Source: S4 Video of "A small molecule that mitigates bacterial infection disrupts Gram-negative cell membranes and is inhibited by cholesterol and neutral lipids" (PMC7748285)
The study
The authors examine JD1, a small molecule picked from an imaging-based chemical screen, and test what it does to the bacterium Salmonella Typhimurium in broth, in cultured cells and in mice, and to host cells.

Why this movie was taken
It is one dose in a live-imaging series (DMSO control and several JD1 concentrations). RAW 264.7 mouse macrophage-like cells were infected with S. Typhimurium SL1344 carrying a chromosomal sifB::gfp reporter, so green is bacterial GFP. The grey image shows the cells (probably transmitted light; not stated). Gentamicin was in the medium to limit bacteria outside cells. JD1 at 0.56 µM was added just before imaging; time 0 is about 2 h after infection. Single panel, one of six fields per well, 40x confocal; GFP was analysed as maximum projections of five images over 15 µm. One frame every 30 min; printed clock 0 to 16 hours. "D13" in the label is probably a well or compound code (unsure). Scale bar 20 µm.

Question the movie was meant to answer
How do the bacterial GFP signal and the macrophages change over time at this dose of JD1?

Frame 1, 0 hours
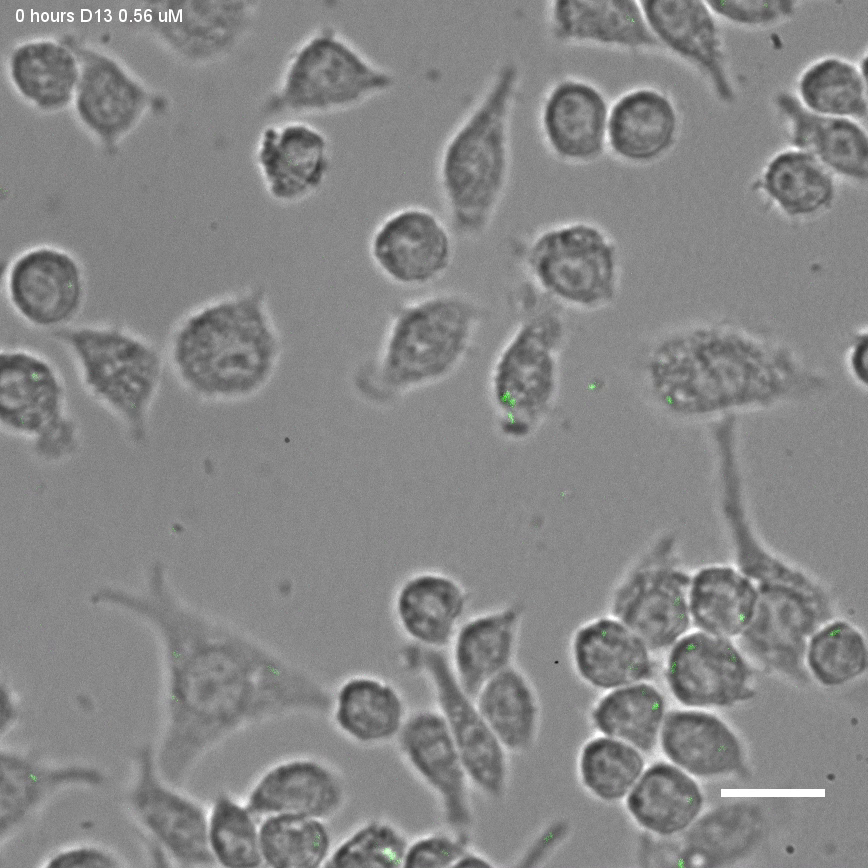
RAW 264.7 macrophages have taken up *Salmonella* Typhimurium, and about 2 h into infection the two sides are still near the start of their contest. From other work, macrophages attack engulfed bacteria with acid, oxidants and lysosomal enzymes, while *Salmonella* senses the acidic, nutrient-poor vacuole and turns on the SPI-2 secretion system. Its effectors remodel the vacuole so that the bacteria can replicate. SifB is a SPI-2-secreted effector, so sifB::gfp brightness reflects both bacterial number and how strongly this intracellular programme is on. Gentamicin enters host cells poorly, so it mainly restrains bacteria outside. JD1 has just been added, and the test is whether this dose limits bacterial signal and whether the macrophages tolerate it.

Bacterial load looks low and uneven: many macrophages show no GFP, others carry a few small puncta, and one elongated cell and one at the lower edge hold brighter clusters. The dim signal could mean few bacteria or a reporter only beginning to accumulate. A few puncta lie outside any visible cell, probably bacteria not taken up or released. Most macrophages look intact, some round and others spread with long processes; one cell with a knobbly, blebbed outline may be stressed or dying, too early to blame on JD1.

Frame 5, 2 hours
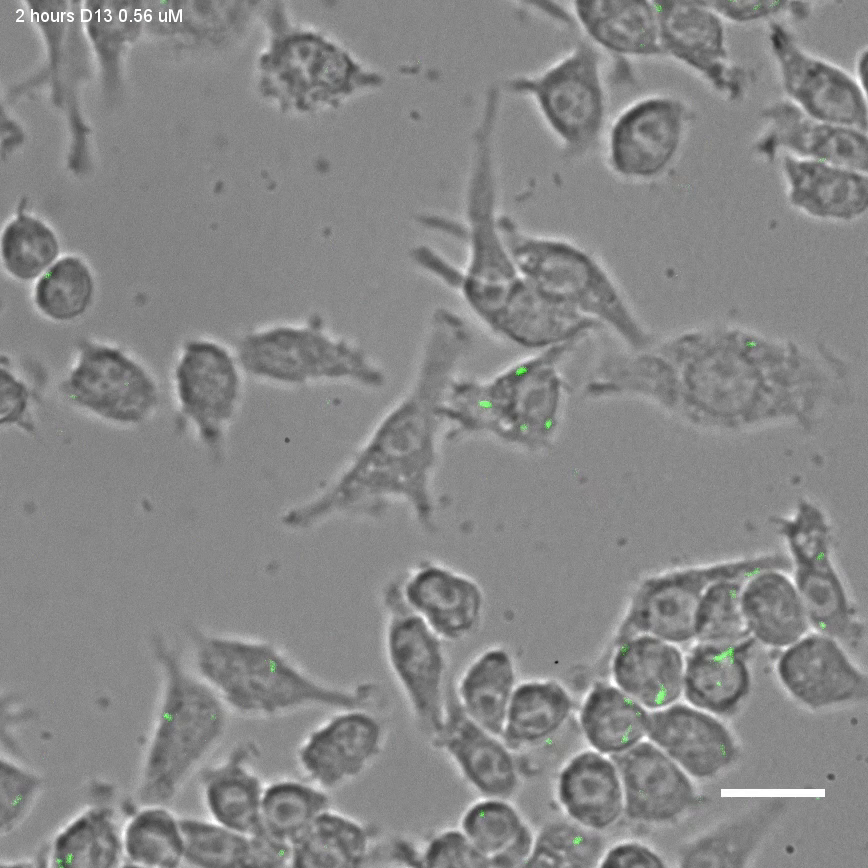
The macrophages are still moving, dividing and clearing debris, so this JD1 dose is not obviously harming them yet. The blebbed cell noted earlier was probably dying: it broke into knobbly fragments against its neighbour, which now stands alone, packed with granules and vacuoles. This is most likely efferocytosis, in which a macrophage engulfs a dying cell and digests it in phagolysosomes.

Two macrophages on the left rounded up and split into pairs. The large, spread infected cell at the lower left also retracted and became two cells, each with a GFP spot. Division can therefore share bacteria between daughters, lowering the load per cell without any killing.

*Salmonella* is gaining signal even so: the area of GFP across the field has roughly doubled in two hours, and in several cells of the crowded cluster the puncta are larger and brighter. Replication and sifB induction could each explain this. In the brightly infected elongated cell, the clump has separated into several spots, probably through vacuole movement as the cell rounded and respread, but its total GFP area also grew by about half, so it did more than spread out.

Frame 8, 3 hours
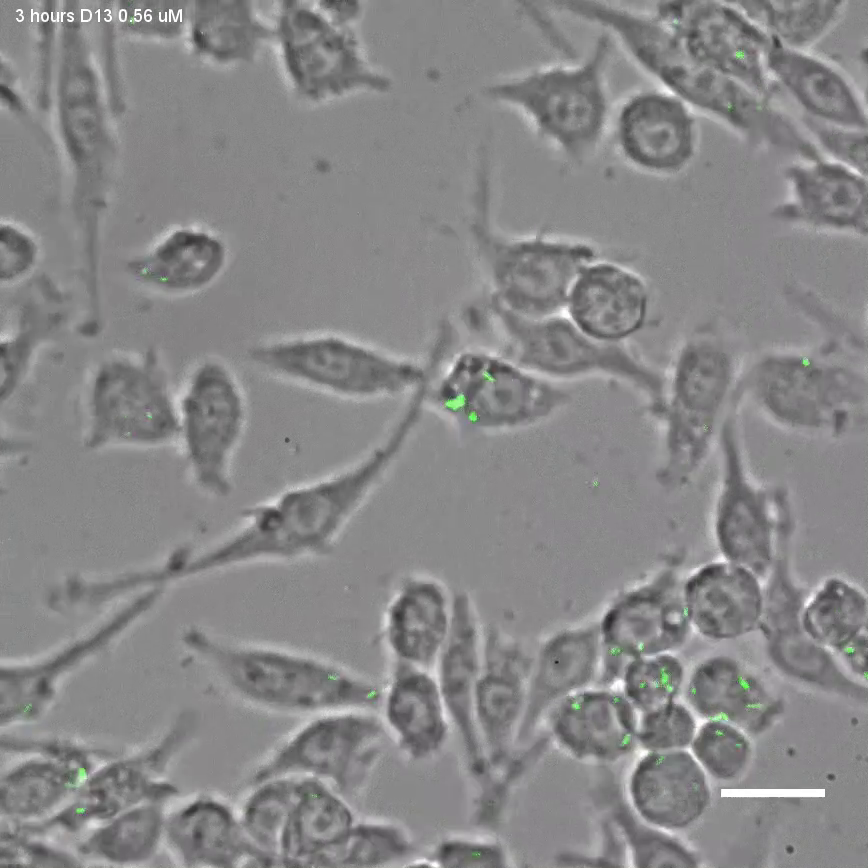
*Salmonella* is persisting at this dose, with modest GFP gains in cells already infected rather than spread through the population. In the crowded cluster, several macrophages now hold more or brighter puncta, including one small round cell with many. About 5 h into infection, early replication and accumulating sifB-driven GFP could both contribute. In the brightly infected central macrophage, bacteria repeatedly gathered and dispersed, ending as a large clump beside dark, vesicle-like granules. Vacuole transport along microtubules probably explains the clumping, but this host's total GFP area also rose by over half, so the signal is growing as well as moving.

The macrophages remain dynamic. The broad, flat infected cell right of centre rounded up and divided, then its daughters respread; one kept the bright GFP spot, while the other shows little signal. Inheritance can therefore be uneven, effectively clearing a cell without killing bacteria. The earlier left-hand pair has separated, and one daughter carries puncta in its tail. Continued division and elongation argue against strong acute toxicity. A DMSO-treated field at the same clock also holds only sparse puncta, so it is too early to see whether JD1 restrains the bacteria.

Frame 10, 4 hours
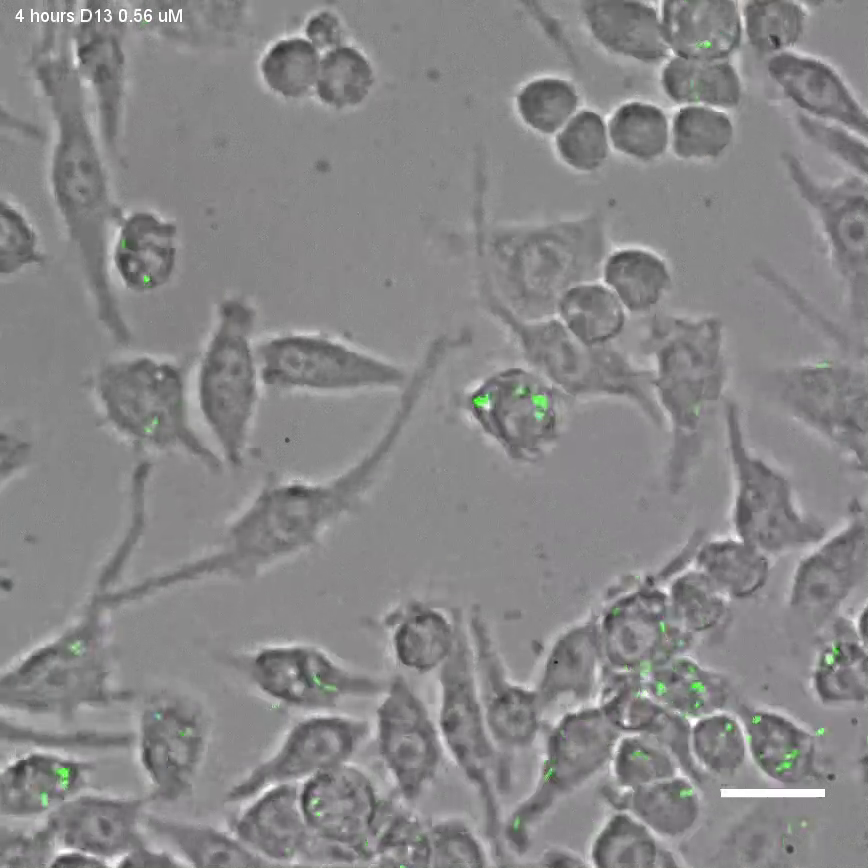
The uninfected or lightly infected macrophages are now proliferating quickly, while *Salmonella* builds up in the hosts it already occupies. The large round cell near the top was in mitosis; it and its teardrop-shaped neighbour apparently gave rise to the four small round cells now there. Rounded cells in the centre and above the cluster also became pairs. Most of these daughters lack visible GFP, so host division lowers the infected fraction without any killing. One spread infected cell at the top right seems to have split too, with faint signal visible in only one of the likely daughters, another uneven inheritance.

Bacterial signal has risen by about half across the field in this hour, notably at the cluster's right edge and lower left, consistent with replication, continuing sifB expression or both. In the central macrophage, the clump dispersed and regathered at opposite sides of a rounder, granular cell, again suggesting vacuole transport, while its total signal also grew.

Within the cluster, a refractile body appeared beside GFP-rich cells. It may be a dying macrophage or a large vacuole, but macrophage death is not widespread.

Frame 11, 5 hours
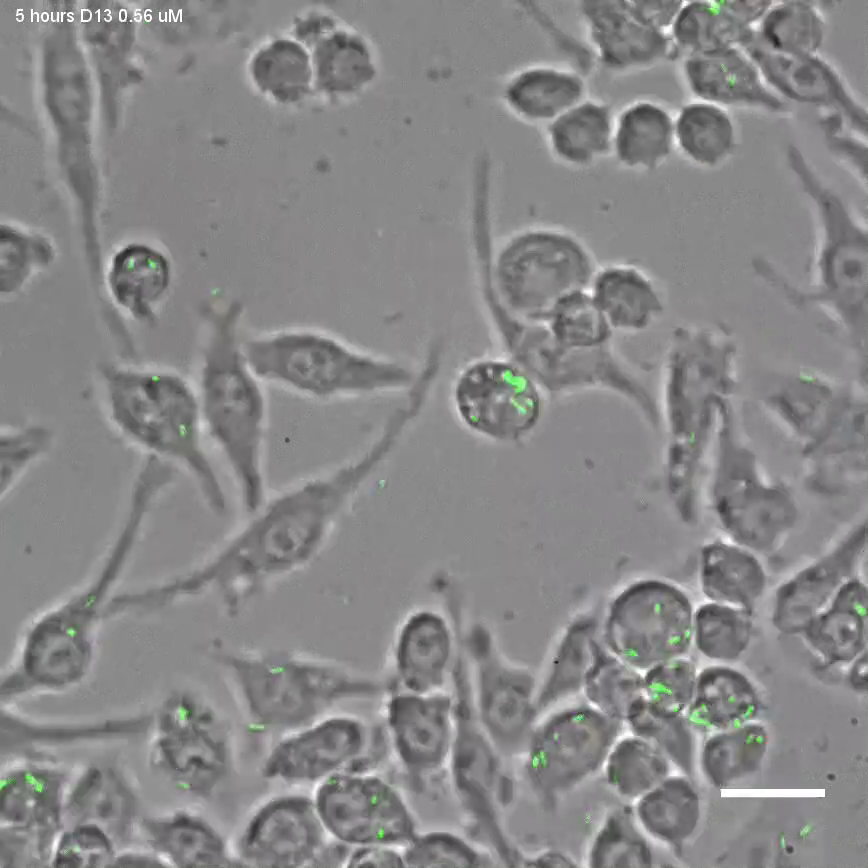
The infected macrophages are changing shape more than their bacterial load. In the crowded cluster, one infected cell has become a large, smooth sphere with a few rod-like GFP spots inside. The flat, apparently uninfected cell above the central macrophage has also rounded up. Both may be approaching mitosis, when cells loosen adhesions and stiffen their cortex, but infection-related swelling could explain the first, and neither has divided yet.

The bright central macrophage is now compact and full of refractile vesicles, with most GFP gathered at one side. A neighbour in the cluster is also vacuolated and GFP-rich. These vesicles could be active phagolysosomes or early stress; the cells' outlines remain intact. The small infected cell at the left has shrunk and darkened, perhaps beginning to die.

*Salmonella* show no clear surge: GFP mostly redistributes among hosts already infected, with a few rods outside cells. The daughters near the top remain rounded and without visible GFP, with ruffled edges, probably starting to reattach.

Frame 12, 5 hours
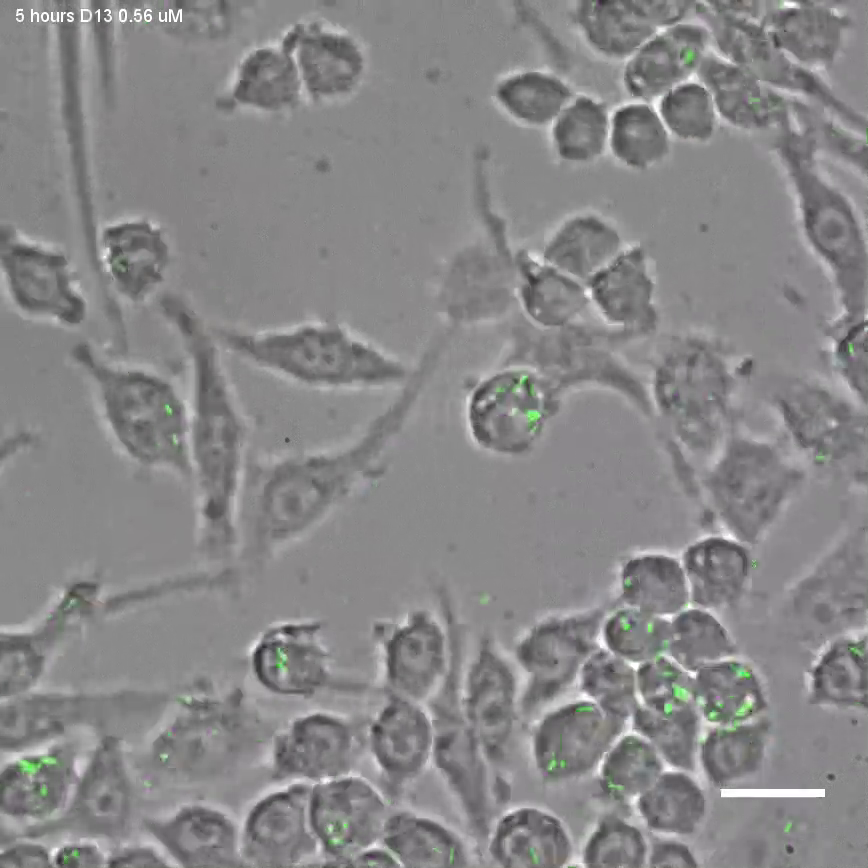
Mitosis now looks like the best explanation for the large infected sphere in the crowded cluster. In its place are two smaller macrophages, one carrying several GFP spots and the other roughly one, so the bacteria appear to have been shared unevenly. This weakens the idea of infection-related swelling. The sphere above the central macrophage has also given way to smaller cells, probably by division, though crowding makes the parentage uncertain.

The small infected cell at the left has re-expanded with ruffled edges, so my earlier suggestion that it was dying now looks wrong. Its GFP is weaker, which could mean bacterial loss, lower sifB expression or a shift out of the imaged depth.

In the central macrophage, bacteria have spread around a large pale compartment, possibly the nucleus or a vacuole, without clear growth. The flat infected cell near the lower cluster has probably retracted into a compact cell, gathering its GFP. *Salmonella* persists without a population-wide surge, while its hosts keep dividing and remodelling their shape.

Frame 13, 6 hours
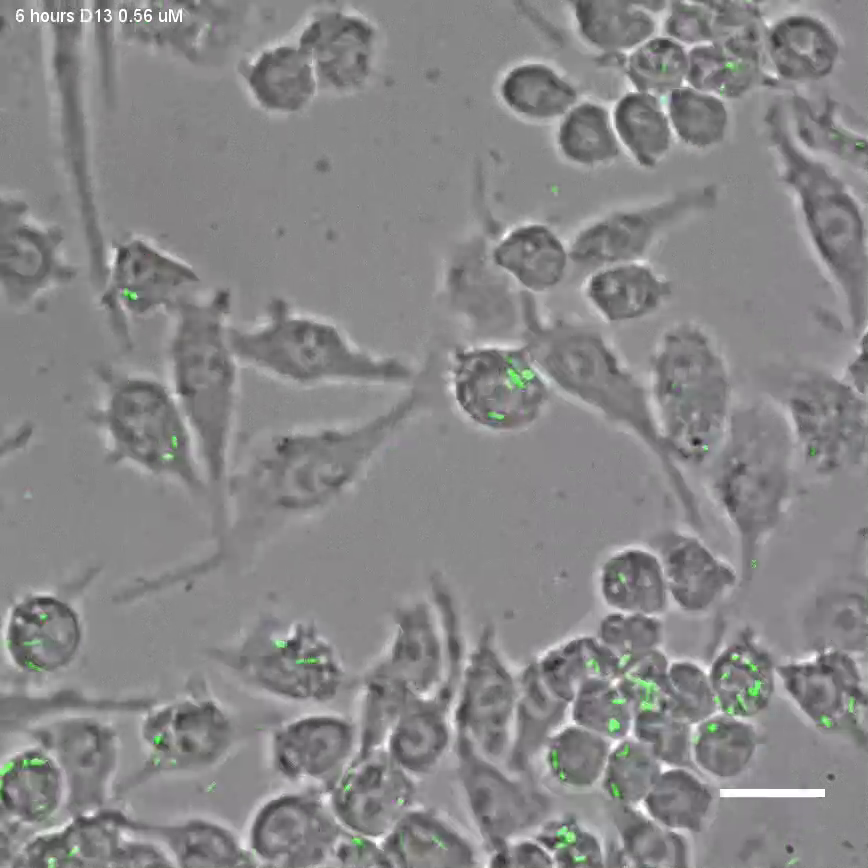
*Salmonella* now look more abundant in several hosts already infected, about 8 h after infection. In the crowded cluster, the right-edge macrophage carries separate GFP-positive rods around much of its interior, and its neighbours hold brighter groups. Intravacuolar replication could explain this, as could rising sifB expression or host rounding that brings more bacteria into the imaged depth. The last is likely at the lower left, where a process-bearing infected cell has become a sphere and a flat one has contracted, gathering scattered GFP.

The small left-hand macrophage has spread further and shows a bright GFP spot again, so its earlier dimming was probably bacteria leaving the imaged depth, not clearance. In the central macrophage, rods separate from the main clump without clear growth.

The three cells above it have moved apart and one has elongated, while the rounded daughters near the top remain compact and GFP-negative. Infection therefore still appears concentrated in existing hosts, without widespread macrophage death.

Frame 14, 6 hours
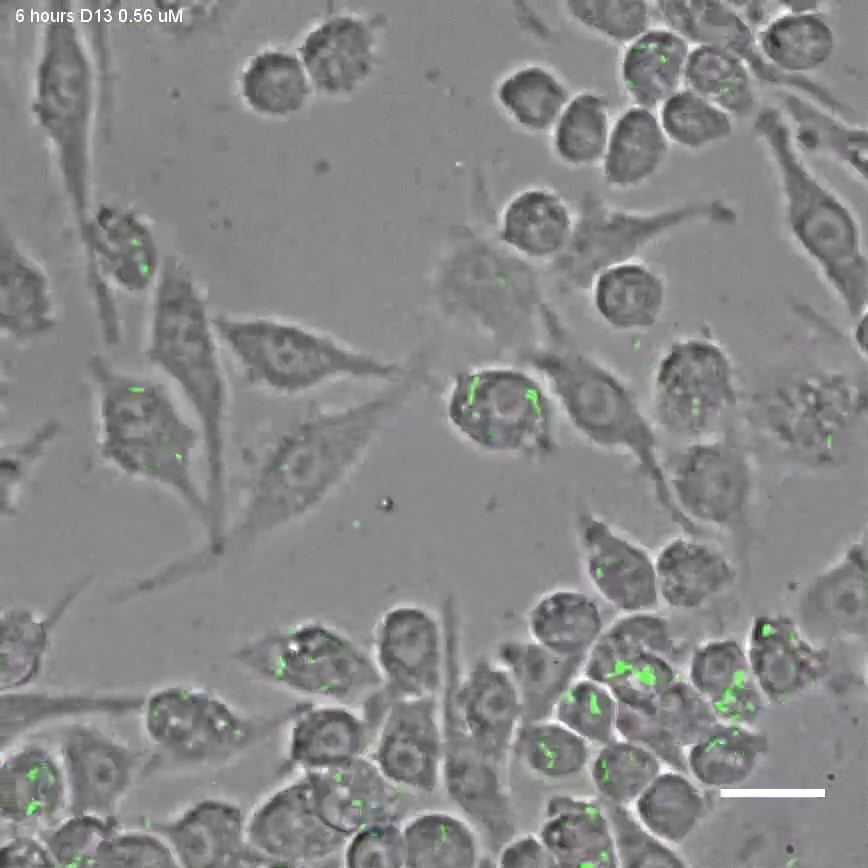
*Salmonella* are regrouping inside their hosts more than clearly multiplying. In the crowded cluster, scattered rods have given way to one large, bright clump beside a refractile vacuole. At its right edge, the GFP that ringed one macrophage now lies to one side of a nucleus, although cells have shifted too much there to be sure it is the same host. Vacuole transport and clustering probably explain this, with replication or rising sifB expression possibly adding signal.

In the central macrophage, the clump has become elongated signals on either side of the nucleus. These could be bacteria lying end to end or elongated cells. The infected sphere at the far lower left has respread and dimmed, supporting the idea that rounding had inflated its signal.

Host shape remains reversible: a cluster cell has grown a tapered tail, while the small left-hand macrophage and a granular cell right of centre have contracted. The daughters near the top remain round and GFP-negative, and no widespread lysis is evident.

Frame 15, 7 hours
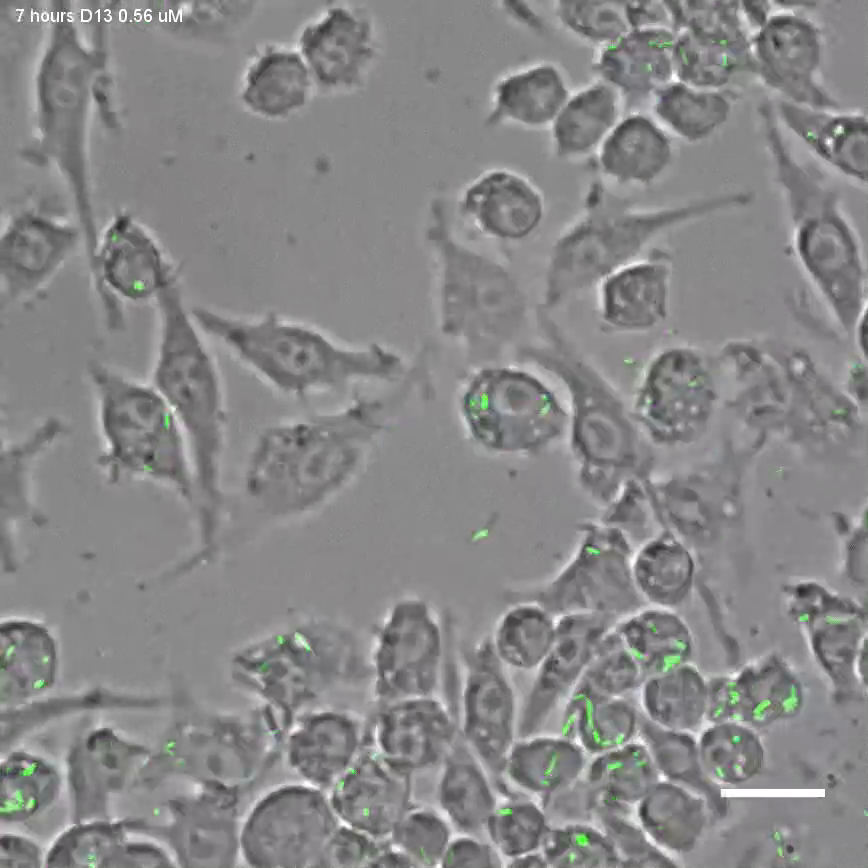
*Salmonella* in one host of the crowded cluster now form a long, curved GFP-positive strand around a large, round pale compartment, probably the nucleus or a swollen vacuole. It could be a chain of rods squeezed against that compartment or a filamentous bacterium that grew without dividing. Stress can cause filamentation in macrophages in other work, but attributing it to JD1 would be a guess. In the central macrophage, the elongated signals have become separate spots, favouring end-to-end rods there.

The cluster's largest clump is gone; a nearby round cell carries several separate groups, though crowding makes its identity uncertain. At the right edge, thick, bright groups line one host's periphery, suggesting persistence and perhaps replication.

The macrophages remain motile: one tapered cluster cell has spread with a rod near its leading tip, while the far-left process-bearing cell has rounded and brightened. A rod group now lies in open space, but no host visibly burst to release it.

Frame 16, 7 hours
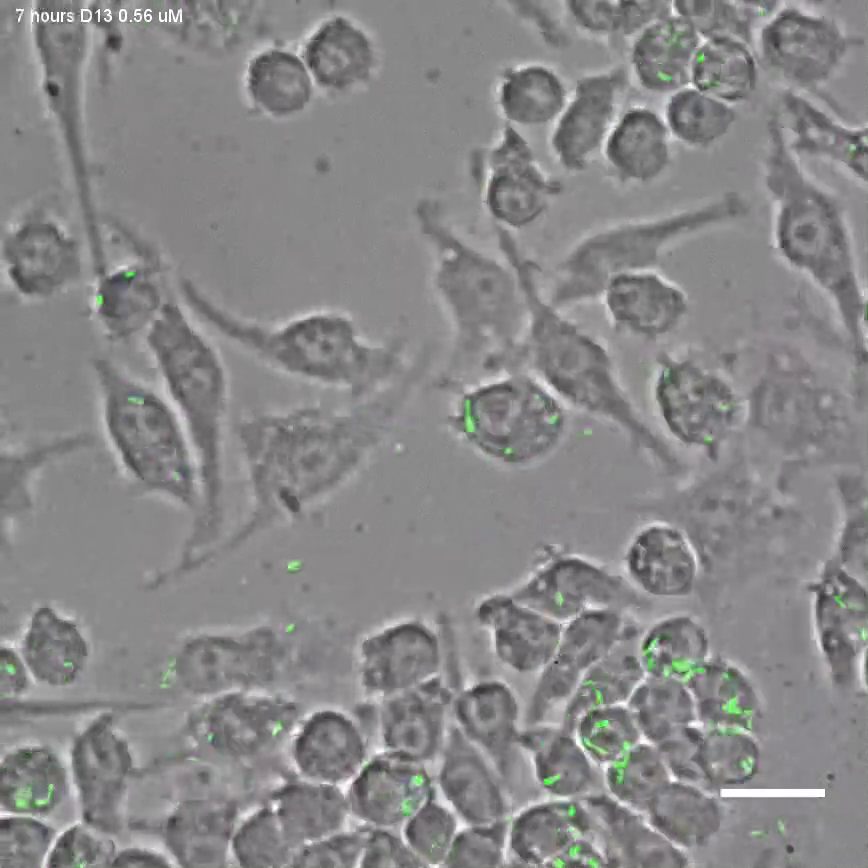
*Salmonella* still look concentrated in hosts of the crowded cluster, where infected macrophages have rounded and packed more tightly. Thick GFP groups now meet at the contact between the upper host and its right-edge neighbour. Replication or rising sifB expression could add to this, but rounding also stacks bacteria into the imaged depth. Two cells pressing together do not prove transfer between them.

The long curved strand is gone: a round macrophage there holds several short segments, with a thinner broken line beside it. This favours a flexible chain or row of rods over one continuous filament, unless a filament divided or shifted out of depth. A straight signal about 7 µm long has reappeared along one edge of the central macrophage, beside smaller spots, so rods there probably keep lining up and separating. That host's total signal is no higher than two hours ago.

At the far lower left, the infected sphere has probably divided: two smaller macrophages take its place, both GFP-positive, the inner one only weakly. Nearby hosts keep changing shape; the GFP-negative round cell beside the cluster has become visibly vacuolated, possibly through active digestion or early stress, but no cell visibly lyses.

